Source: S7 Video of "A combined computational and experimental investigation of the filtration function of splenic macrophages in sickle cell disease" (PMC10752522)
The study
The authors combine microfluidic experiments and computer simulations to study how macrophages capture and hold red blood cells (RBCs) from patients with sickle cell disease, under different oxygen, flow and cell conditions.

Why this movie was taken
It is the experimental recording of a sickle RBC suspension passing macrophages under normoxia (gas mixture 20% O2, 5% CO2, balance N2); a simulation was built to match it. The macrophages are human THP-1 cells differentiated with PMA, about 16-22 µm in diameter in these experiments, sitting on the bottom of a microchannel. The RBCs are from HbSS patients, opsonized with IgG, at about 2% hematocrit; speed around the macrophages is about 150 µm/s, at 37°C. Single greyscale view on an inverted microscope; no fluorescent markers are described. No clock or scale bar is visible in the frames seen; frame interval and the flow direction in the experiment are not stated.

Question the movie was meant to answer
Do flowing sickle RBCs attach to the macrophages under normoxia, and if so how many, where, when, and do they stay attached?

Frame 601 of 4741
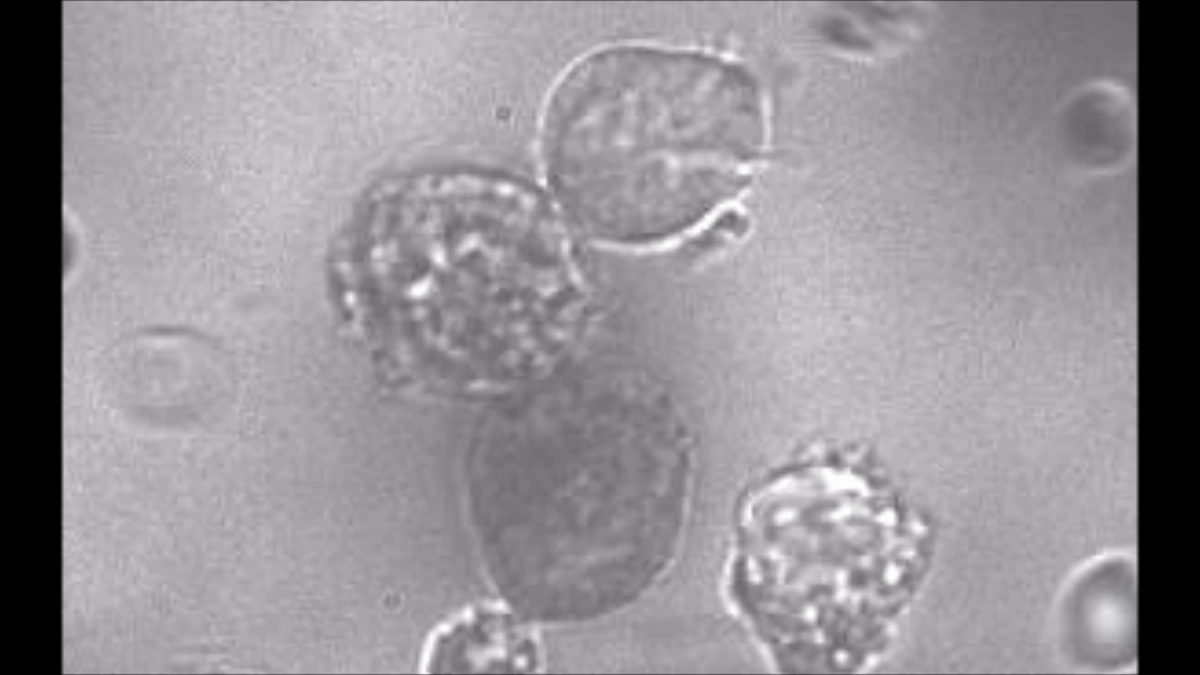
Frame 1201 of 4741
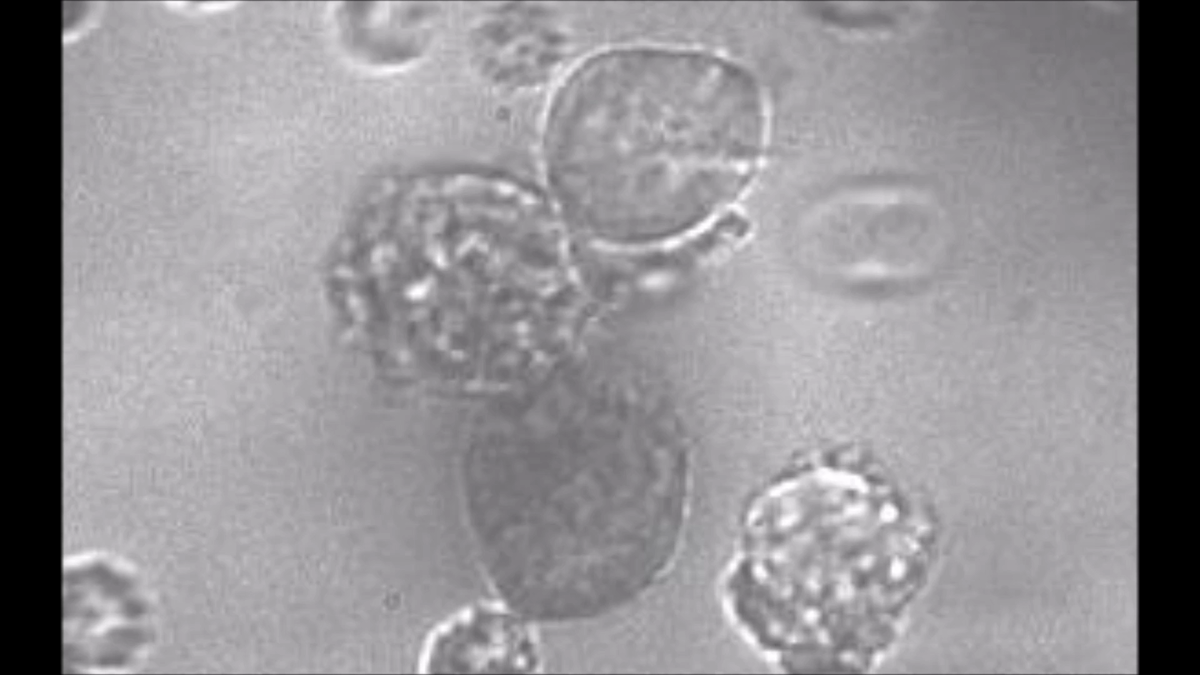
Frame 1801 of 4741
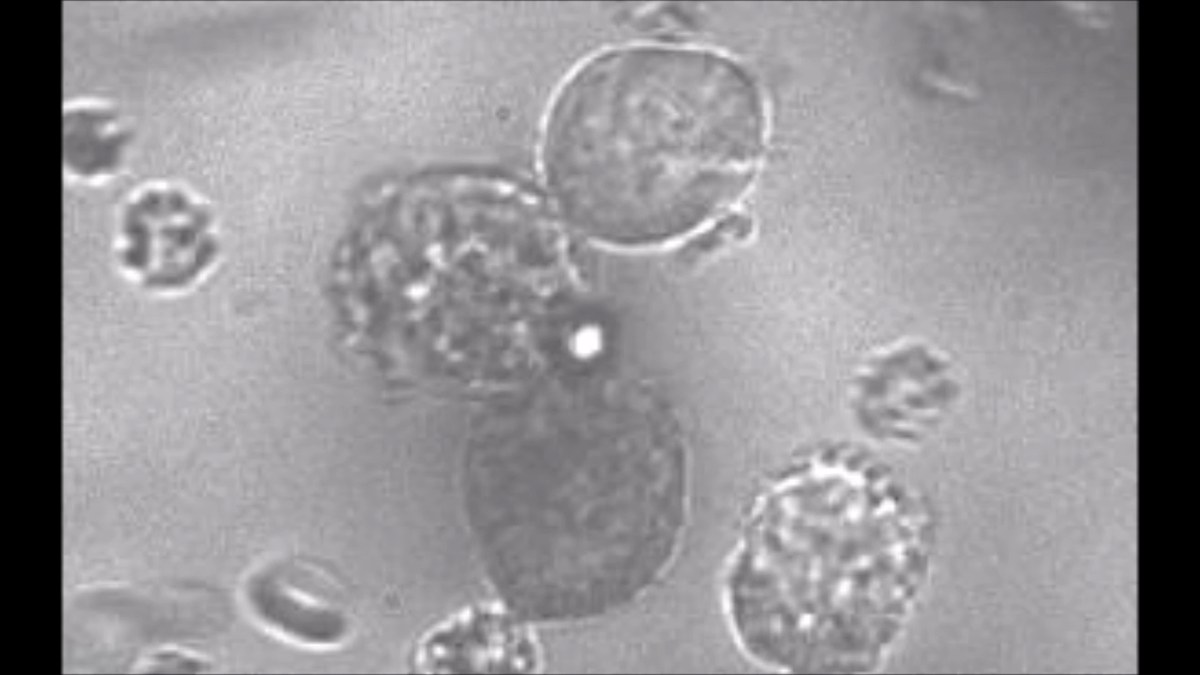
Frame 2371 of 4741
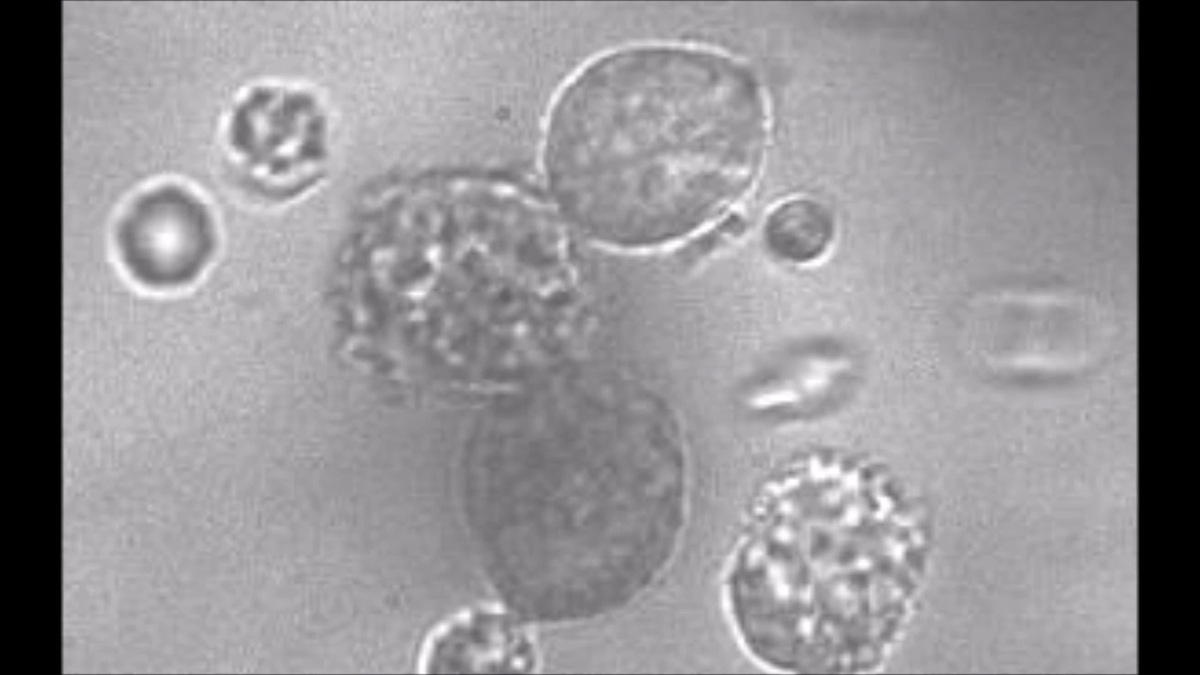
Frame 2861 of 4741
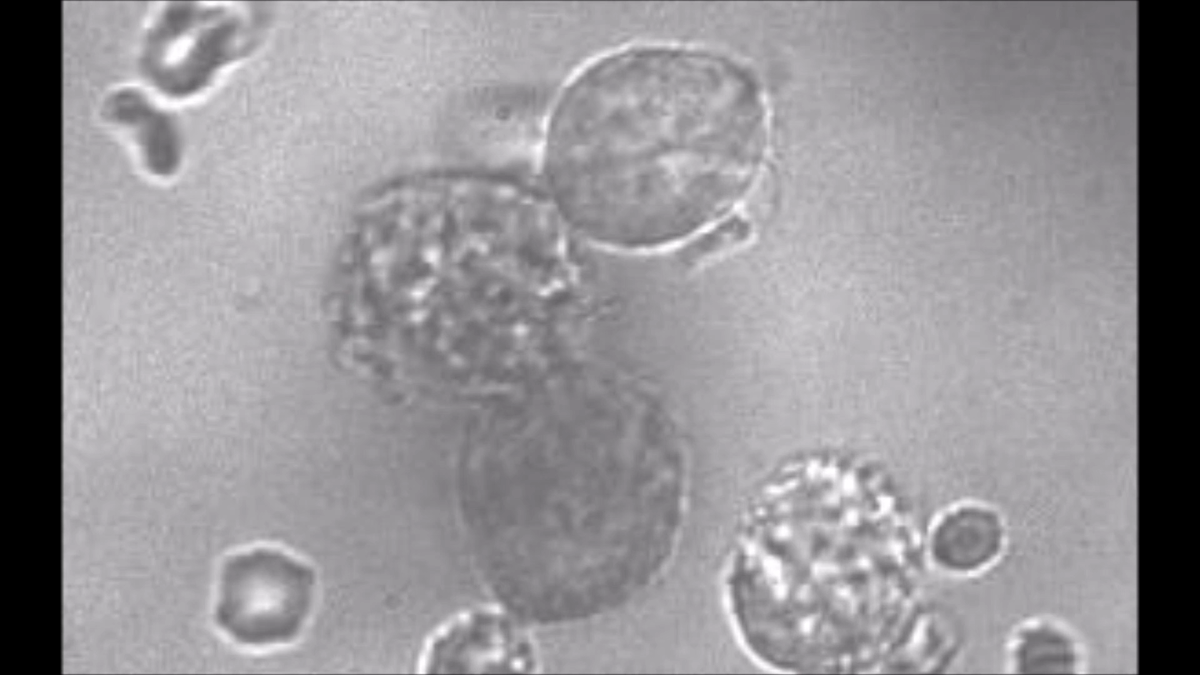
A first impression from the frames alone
RBC stalls lengthen through the recording, then shorten in the last one timed. The stalls timed in the notes grow from about 20-60 frames early (to 1201), to about 65-80 frames (1441-2600), then about 185, 160, 87 and two of about 200 frames (2873-3930). The last is about 80 frames (4105-4185). Every cell still leaves, so a final count of zero hides this trend. Candidate causes are macrophage priming by repeated IgG contact, a changing mix of RBCs, slower flow near the floor, or the changing shape of the separate macrophage. The sample is small and the stalls were not picked by a blind rule, so the trend is suggestive only.

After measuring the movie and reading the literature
Longer red-cell stalls are mostly near head-on hits
In one movie, all five long pauses of sickle red cells against macrophages begin between frames 2513 and 3609, but there is no steady lengthening, and four of the five were the most nearly head-on hits; why they were held was not tested.

The reported steady lengthening is not supported: in 20 flank contacts on two macrophages, dwell does not rise with time (rho 0.15, p 0.52; speed-normalised 0.14, p 0.55). The long stalls themselves are real. Five of 20 contacts lasted 150-216 frames: three at the separate macrophage, from 2513, 2849 and 3609, and two at the uppermost, from 3105 and 3377. All are late, within seven consecutive contacts (p 0.014, window chosen after looking). Yet five of the ten contacts after frame 2400 are brief, including the last three. The rising sequence appears only when contacts under 40 frames are left out (rho 0.70, n 13). The 2513 stall, put in a 65-80-frame class, lasts about 150.

Where a cell hits predicts dwell better than when it hits. Red cells come from the right, and flow divides around each macrophage. With post hoc divides, the four most nearly head-on contacts of 20 are four of the five long stalls. Dwell follows offset after allowing for time (partial r -0.60 to -0.75 for four of five divide placements, -0.44 and not significant for the fifth), while time after allowing for offset gives 0.33-0.42, not significant. The relation is strong at the uppermost macrophage (9 contacts) and sensitive to the assumed divide at the separate one (11 contacts).

Several results count against geometry as the whole answer. The 2849 cell stayed about 216 frames at nearly the same approach height as three early cells that left within 24-40 frames. Offset does not predict dwell among early contacts, and none of those came closer than 17 pixels, so a change in the macrophages was never put to a matched test. Free cells slowed about 1.8-fold during the movie, by lower height or lower pump flow, but approach speed has no independent effect on dwell.

What is seen is stalling and release. Bonds, IgG priming, red-cell type and macrophage shape are untested as causes: there are no uncoated cells, receptor blockade or height data here, and the three other movies opened cannot supply the comparison.

The source paper plots only a cumulative count reaching three attached cells and gives no dwell trend. Lingering of red cells near a separation surface is known at vessel forks. A related spleen-chip paper suggests receptor stimulation by adhered cells. What remains new is small: a probable case of lingering at a macrophage, in one recording.

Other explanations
Macrophage priming by repeated IgG contact (about 12%): for, the five long contacts cluster in time (p=0.014, post hoc) and a weak residual time effect remains (0.33-0.42, p=0.09-0.20); against, 5 of 10 late contacts are brief, including the last three. No control exists. | Changing shape of the separate macrophage (about 12%): a protrusion seen by ~3461 holds the 3609 cell, but the 2513 and 2849 stalls precede it and the uppermost macrophage also has two long stalls; shape could have moved the divide. | Change in RBC mix (about 15%): long stallers look smooth or small and round, early contacts often spiky or elongated; short late contacts include smooth cells; not scored blind. | Slower or nearer-floor flow alone (about 5%): speed falls ~1.8-fold, long stalls are ~4-5 times a typical contact, and approach speed has no independent effect. Remaining ~6%: other or mixed causes.

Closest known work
Nearest opened: PMC11480766 (passages): RBCs lingering at a bifurcation apex travel near the separation surface/centreline and stay longer before choosing a branch. Same geometric principle; differs in being a vessel apex without a macrophage. Left as new: only the suggestion, in 20 contacts on two macrophages in one movie, that the same holds for IgG-coated sickle RBCs at a macrophage. PMC9963977 (opened, passages): THP-1 spleen chip; counts attached sickle RBCs and suggests that adhered RBCs may stimulate receptors and raise the response to later cells; no per-contact dwell trend in passages read. PMC11051830 (not opened, abstract): stagnation-point single-cell capture. PMC13351919 (not opened, abstract): lingering and RBC rigidity in vivo.

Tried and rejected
Automatic residence at the separate macrophage was rejected because templates locked onto its granules (residence vs time rho=-0.08, vs offset n.s. at every divide); strips were read instead, not blind. The first passage table broke tracks and missed the 2849 and 3609 stalls; it gave normalised dwell falling with time at the separate macrophage (rho=-0.84), which was not used. The slower-flow contribution in my first version was tested and dropped. Stall tracks do not decide between slow escape from a saddle point and a short bond: the 2513 cell creeps then releases, the 3377 cell barely moves for ~100 frames. A first version of the permutation script failed on syntax. Divides, the 100-frame limit and the 2400 cut were chosen after seeing data.

